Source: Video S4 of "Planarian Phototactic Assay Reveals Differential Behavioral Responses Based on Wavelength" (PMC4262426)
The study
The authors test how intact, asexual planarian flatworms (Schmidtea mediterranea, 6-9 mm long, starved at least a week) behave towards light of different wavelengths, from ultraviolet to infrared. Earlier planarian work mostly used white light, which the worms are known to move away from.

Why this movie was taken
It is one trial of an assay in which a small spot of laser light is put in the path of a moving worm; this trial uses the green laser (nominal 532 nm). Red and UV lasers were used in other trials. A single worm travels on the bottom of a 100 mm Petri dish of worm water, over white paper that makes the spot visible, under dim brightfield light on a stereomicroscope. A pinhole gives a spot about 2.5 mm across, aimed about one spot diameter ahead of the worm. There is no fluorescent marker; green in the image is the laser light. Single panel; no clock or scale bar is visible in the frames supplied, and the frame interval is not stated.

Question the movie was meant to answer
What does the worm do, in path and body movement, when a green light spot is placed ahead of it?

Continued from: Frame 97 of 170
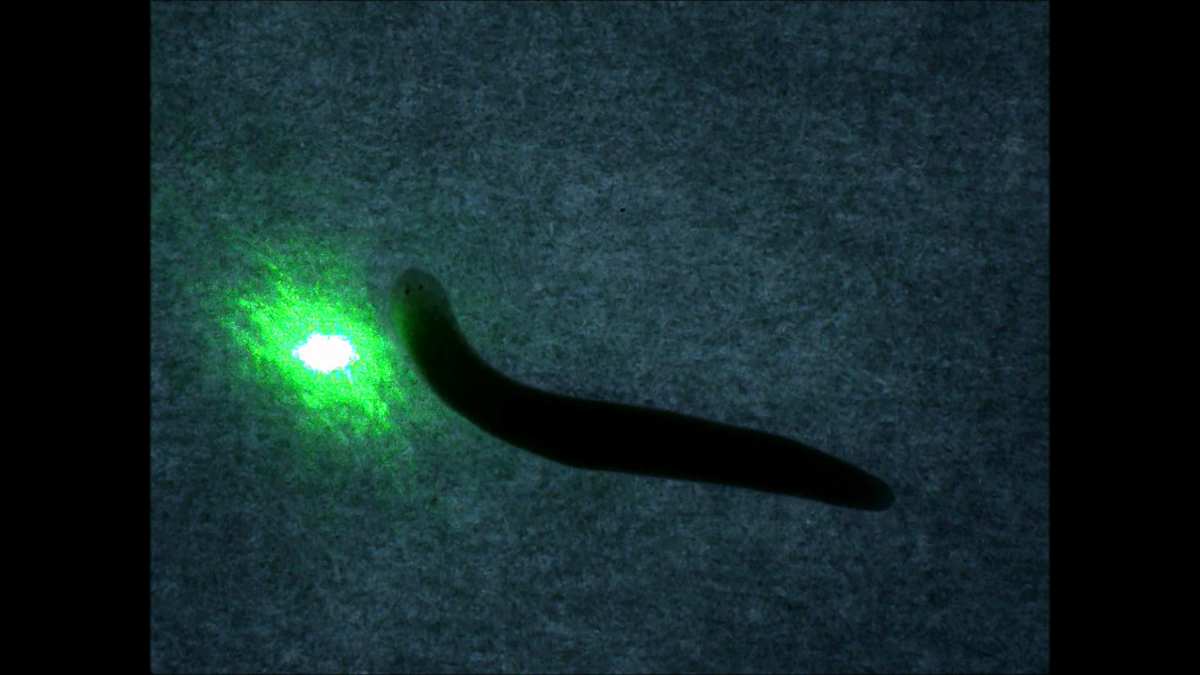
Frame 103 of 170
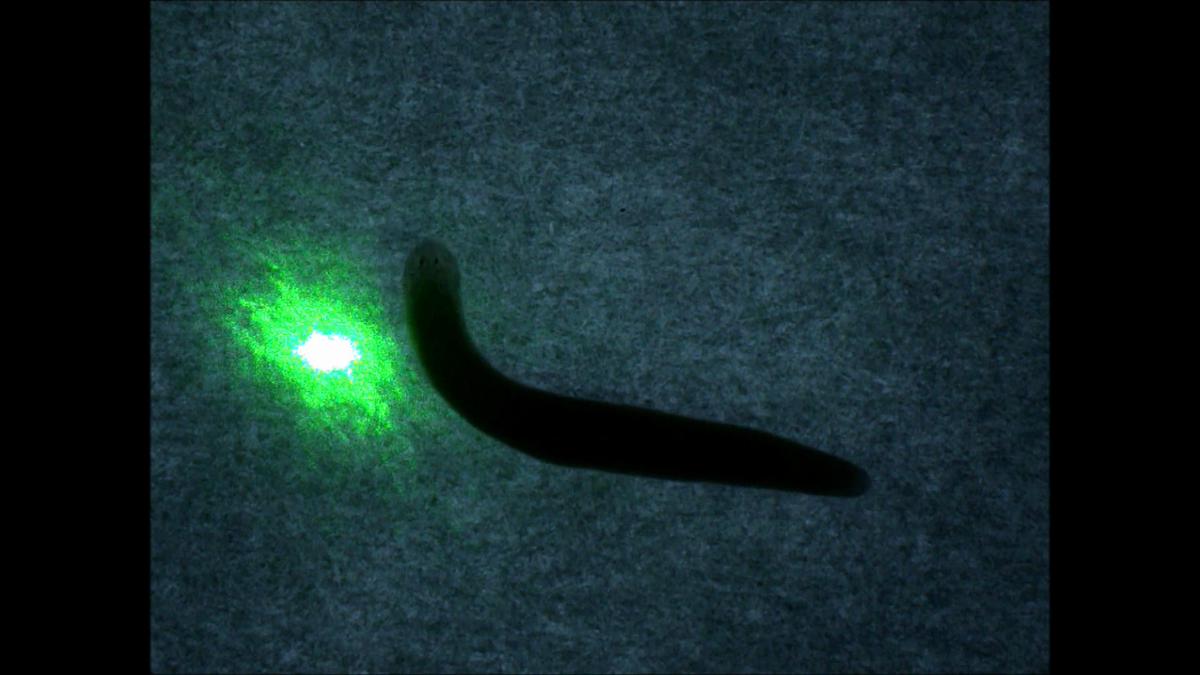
The worm keeps escaping past the green spot, gliding onward while its front end turns another 15 degrees or so away. In this single update its eyes move about a quarter farther from the almost stationary spot, and the floor beside the head tip goes dark, so photoreceptor input is probably falling quickly. The lit rim does not vanish but dims at the neck and spreads back along the spot-facing flank.

The tissue just behind the eyes had leaned slightly toward the spot's side and now points straight past it. Turning thus continues at much the same rate as the light at the head weakens. Body-wall muscle may still be responding to the earlier stimulus, or to the remaining glow on the spot-facing eye, although exploratory steering also fits. The spot now lies well behind the head's lateral axis.

The strongest bend stays near the same place on the floor as the body slides through it, so successive trunk regions follow the head's path. The tail also advances, with little change in body length, supporting uninterrupted ciliary gliding combined with muscular steering rather than contractile recoil.

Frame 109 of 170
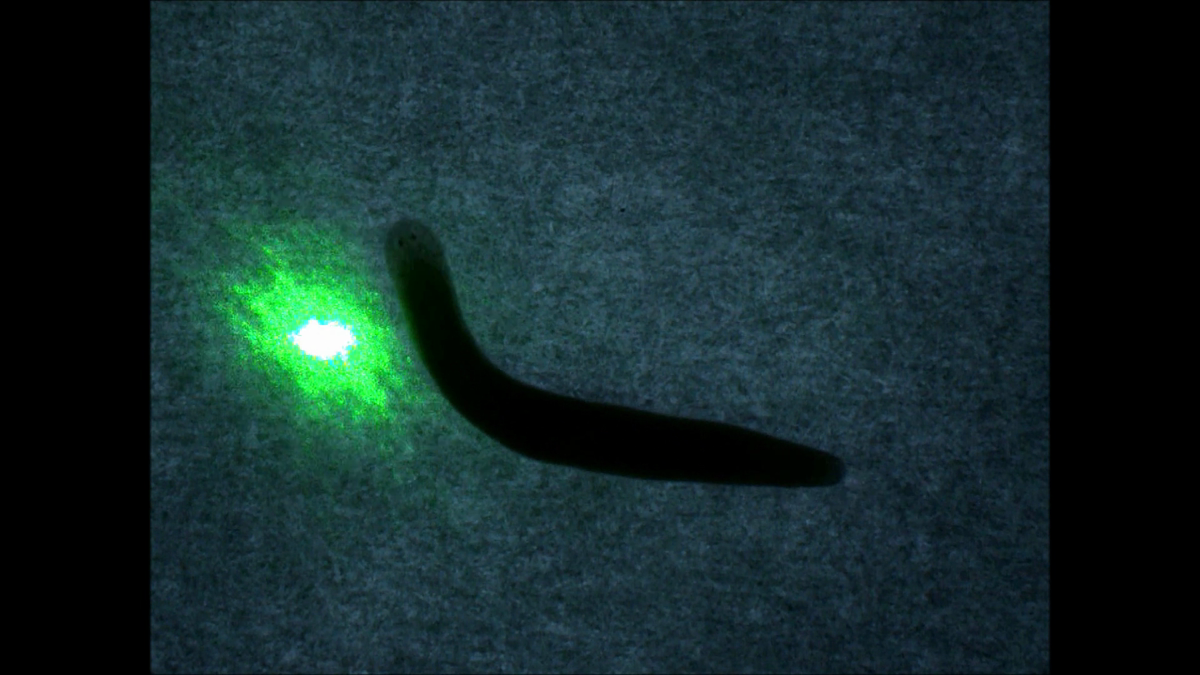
The worm keeps gliding past the green spot, but its avoidance turn has eased and its head now swings partway back toward the spot's side. The line through the two eye dots rotates with the head, so this is a real change of heading, although the head still points past the halo. Body-wall muscle on the inside of the bend is probably relaxing, perhaps with slight contraction on the spot-facing side.

The eyes stay about as far from the spot's centre as before, because the head curves back and the experimenter moves the spot slightly along with it. The continued turning in the last note was therefore brief. With the spot now beside and behind the head, the aversive signal may be too weak to hold the turn, though exploratory swinging also fits.

Head and tail advance by similar amounts at nearly constant body length, so ciliary gliding continues. The trunk still follows the curve, and the flank beside the halo shows no local contraction.

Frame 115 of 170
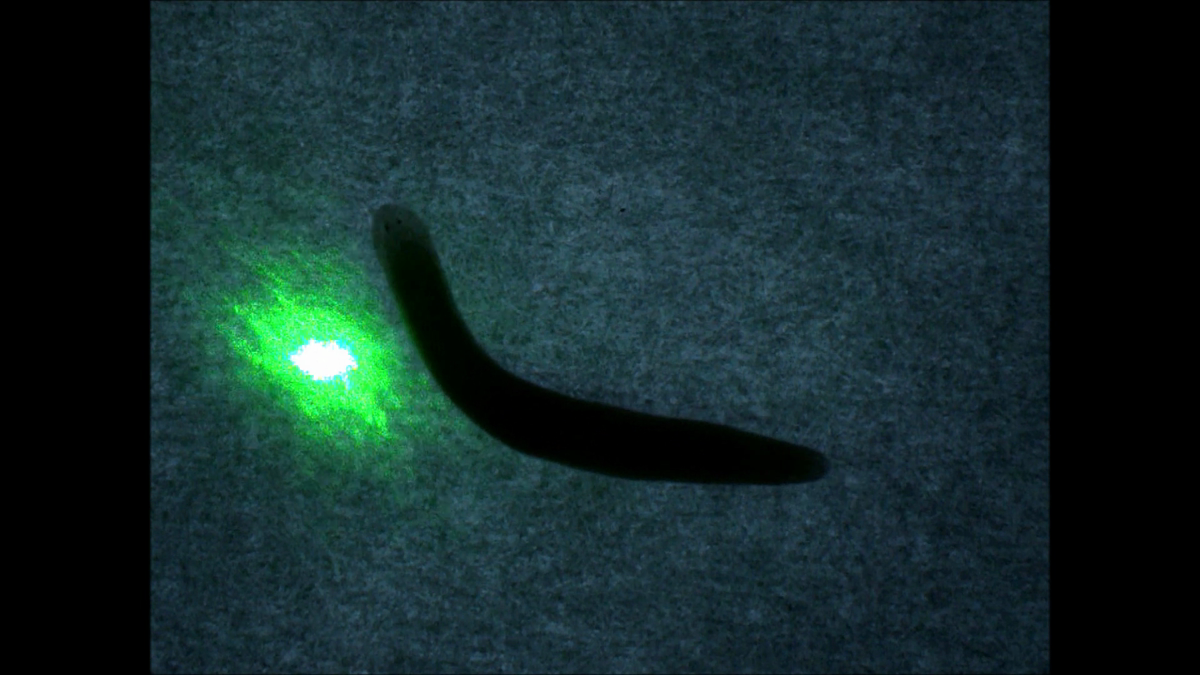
The worm keeps gliding past the spot, and the partial return of its head becomes its path: the eye dots keep nearly the same orientation while the tissue behind them comes into line, so the front now slants forward and slightly to the spot's side instead of curving into it. The bend farther back opens a little, probably as body-wall muscle on its inner side relaxes.

The eyes end up nearly a fifth farther from the spot's centre, but most of that gap comes from the experimenter drawing the spot back toward the trunk. The eyes have probably lost light, and the worm does not renew its turn away. This fits a steering signal that fades once the spot lies behind the head, though ordinary exploratory steering could look the same.

The flank stays beside the halo without bunching or bending away, so light there evokes no visible local response. Head and tail advance by similar amounts, consistent with continuous ciliary gliding.

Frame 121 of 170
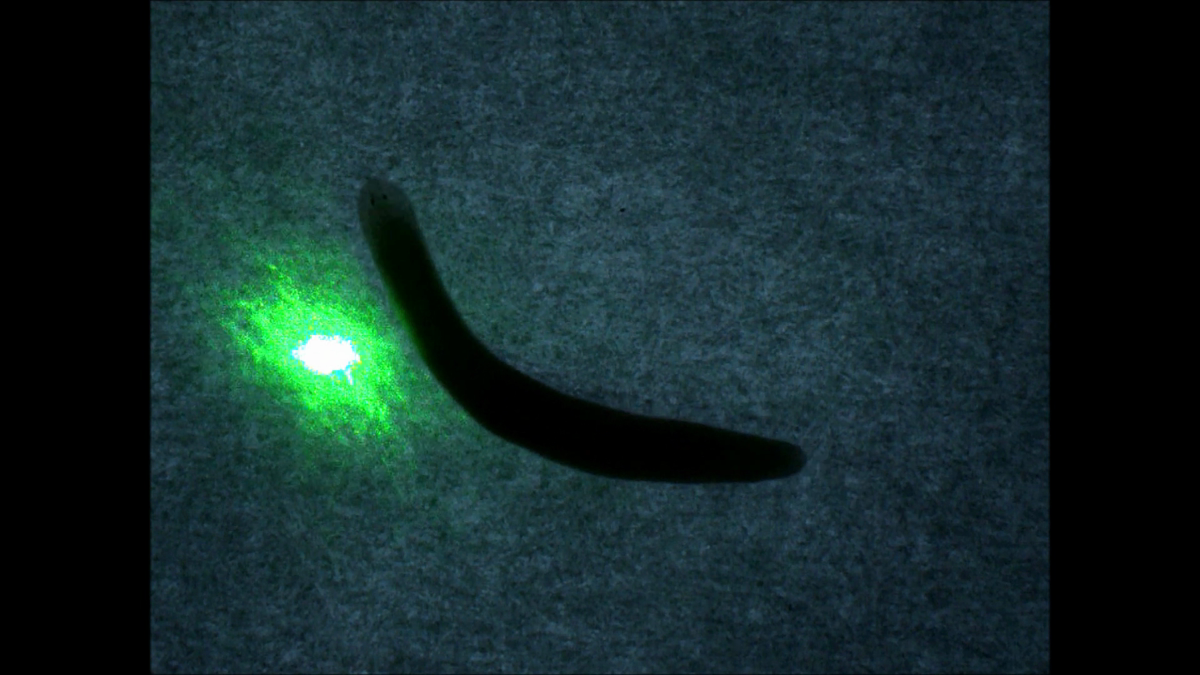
The worm keeps gliding past the spot without renewing a strong turn away, so the avoidance now looks like a completed detour rather than a continuing escape. Head and tail advance by similar amounts in this one update and body length barely changes, which fits uninterrupted ciliary propulsion. The head's heading changes by less than 10 degrees, while the bend behind it opens into a broader curve as trunk regions follow through it. Muscle on the inner side of the bend is probably relaxing.

The eyes move slightly farther from the spot's centre, this time mainly through the worm's own progress because the spot hardly shifts. The trunk now lies along the halo's fringe, and the faint lit rim has travelled back along its spot-facing flank as the body slides by. That flank neither bunches nor bends away. In other work on this species, a green spot on the tail evoked no response, whereas near-UV made the tail thin and pull away (PMC5536891). Steering therefore probably depends on light reaching the head, although the flank here receives only fringe light, too weak to be a test by itself. The head tip also narrows slightly, probably a small shape change during exploration.

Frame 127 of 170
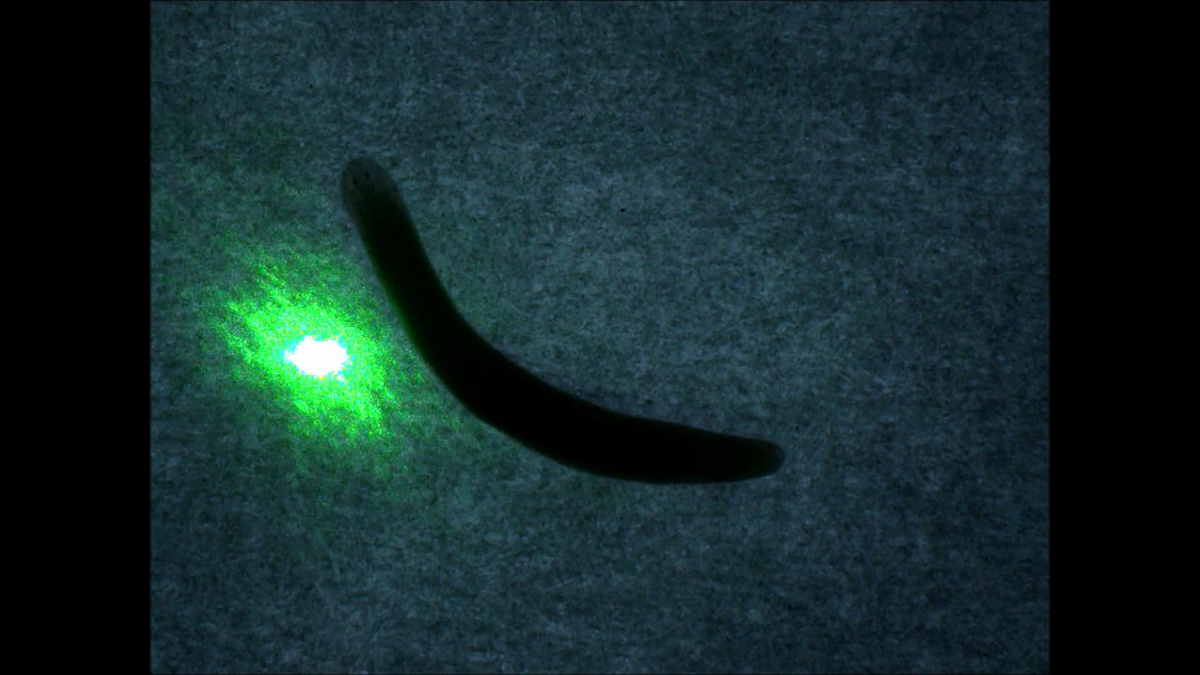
The worm keeps gliding away from the spot, and its head now swings slightly further back toward the spot's side, bringing its heading nearer to its original course. The line through the eye dots tilts with the head, so this is real steering, probably by mild body-wall muscle contraction on the spot-facing side. The head tip is broad and rounded again, so its earlier narrowing was a brief shape change.

The eyes end up about a tenth farther from the spot's centre, mainly through the worm's own progress. With the spot well behind them, photoreceptor input is probably too weak to oppose this swing. The return would fit avoidance that lasts only while light reaches the head, although exploratory steering is equally possible.

Head and tail advance by similar amounts, and the trunk bend opens further, consistent with steady ciliary gliding. The trunk's spot-facing flank keeps a faint lit rim, still without bunching or bending away.

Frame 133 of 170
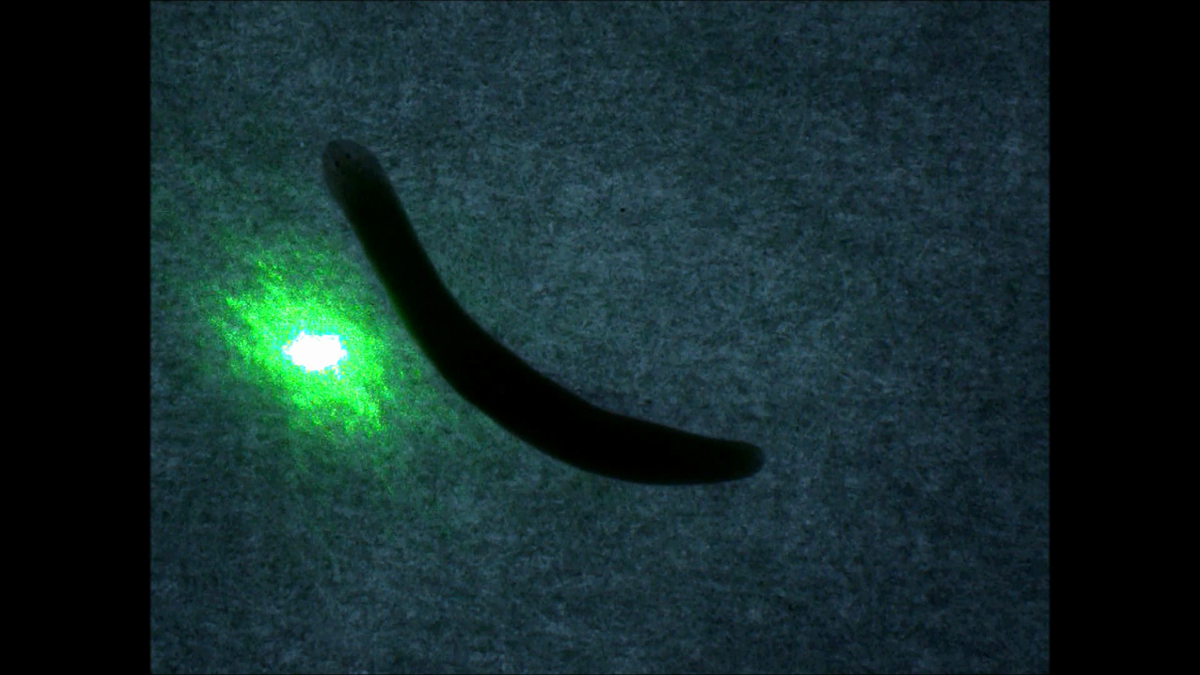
The worm keeps gliding past the spot and goes on steering back toward its original course. Its head moves forward and toward the spot's side, and the line through the eye dots rotates by about another 10 degrees, much as in the last update, so the return is active steering and not only travel along a heading already set. The tissue behind the head leans a little further the same way and the trunk bend opens again, probably as muscle on the inner side of the curve relaxes and the spot-facing side contracts mildly.

The eyes end up slightly farther from the spot's centre, mainly through the worm's own movement, because the spot shifts very little. Photoreceptor input is therefore probably still falling, and no second turn away follows. This again fits avoidance that ends once the spot lies behind the head, though exploratory steering is not excluded.

The tail advances about two-thirds as far as the head, without bunching, consistent with steady ciliary gliding and perhaps very slight lengthening. The trunk flank near the halo still bends no further away.

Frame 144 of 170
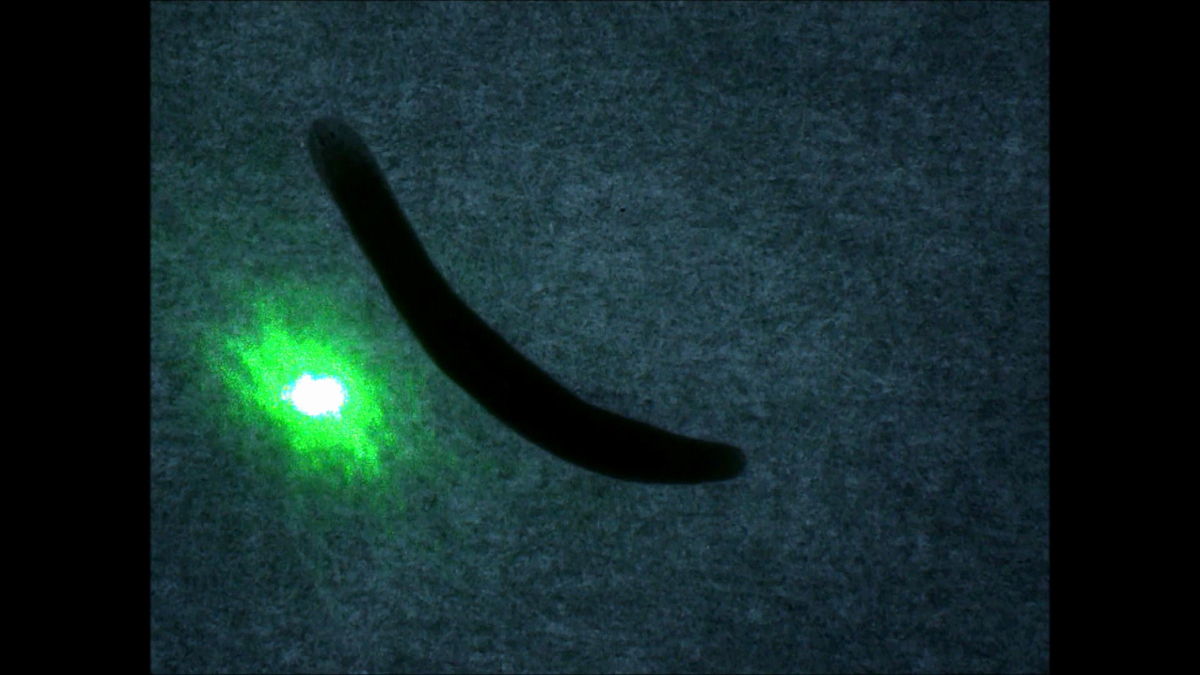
The worm keeps gliding away with no second strong avoidance turn, and its return pauses: the head moves forward on much the same heading in this single update, with the eye line rocking slightly back the other way. The eyes end up about a third farther from the spot's centre, but most of that gap comes from the experimenter drawing the spot back. Photoreceptor input is therefore probably falling, and the renewed distance cannot be credited to the worm's own escape alone. The small rocking of the head fits ordinary exploratory sway.

The lit rim on the trunk's flank fades as the halo moves away, and the trunk shows no abrupt change of shape or pace. Fringe light was thus probably not driving a strong local muscle response there, though the bend was already opening gradually and weak extraocular sensitivity remains possible.

The head advances somewhat more than the tail, suggesting slight lengthening by body-wall muscle on top of ciliary gliding. The head tip also looks narrower and lopsided, probably another brief exploratory shape change.

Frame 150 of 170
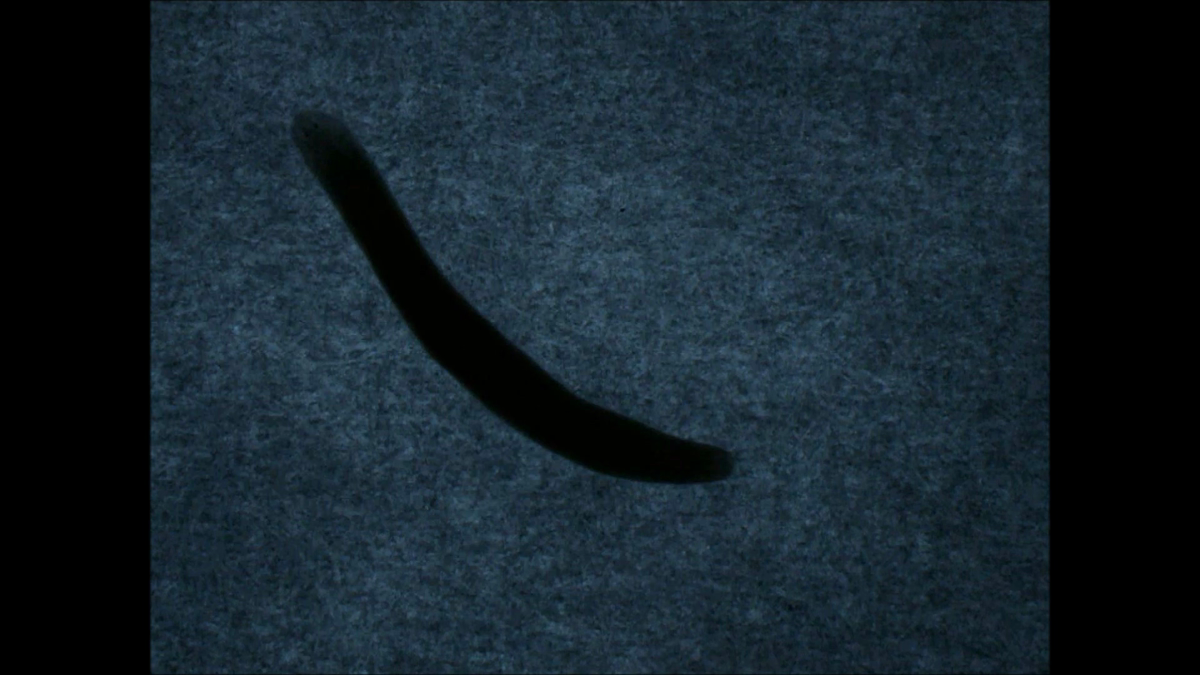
The worm keeps gliding after the green light disappears, so neither its forward movement nor its return toward the spot's side needs continuing stimulation. The spot and its surrounding glow vanish together in a single update, probably because the experimenter turned the laser off or blocked it. No startle, stop or bunching follows, though one update may be too brief to show a delayed response.

The head moves mainly forward and partly toward where the spot had been, its eye line rotating about 10 degrees that way. Mild body-wall muscle contraction on that side probably steers it. The photoreceptors now receive only the dim background light, leaving no directional green signal to oppose the swing, but exploratory steering would look the same.

Head and tail both take a shorter step than in the last update. Equally short steps have come at every fifth update since frame 25, with the light on, so uneven sampling explains this better than slowing at lights-off. The head again travels farther than the tail and the body is slightly longer than during the detour, by only 1 to 3 percent, close to the limit of what can be measured.

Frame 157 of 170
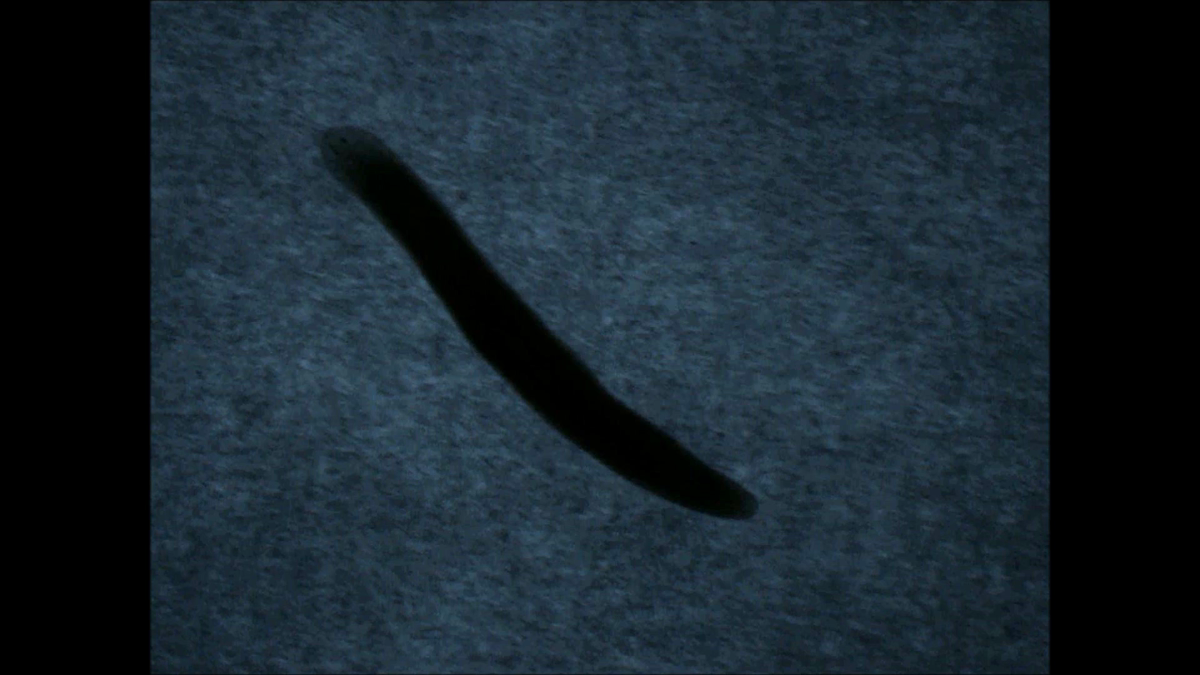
The worm is still gliding forward in the dark, although its whole outline seems to slip backward in the field. The floor texture slides the same way by a larger amount and smears in the second update, so the experimenter is probably moving the dish, and this is not a withdrawal. Measured against the floor, head and tail both advance in both updates, but not evenly: the head gains more in the first, the tail in the second. Ciliary propulsion continues, with no stop or withdrawal that would indicate a delayed startle to the loss of light.

Body length peaks in the first update and falls by about 2 percent in the second, as the rear catches up and a small kink appears in the flank behind mid-trunk. That is probably mild longitudinal muscle contraction beginning as the dish moves, although a change this small is close to the measuring limit.

The head rotates nearly 20 degrees further toward the spot's former side, bringing its heading nearer to the original course. The trunk follows and the body becomes almost straight, probably as body-wall muscle on the inner side of the old bend relaxes. With no green spot present, this fits recovery after avoidance, but exploratory steering or disturbance from the moving dish could contribute.

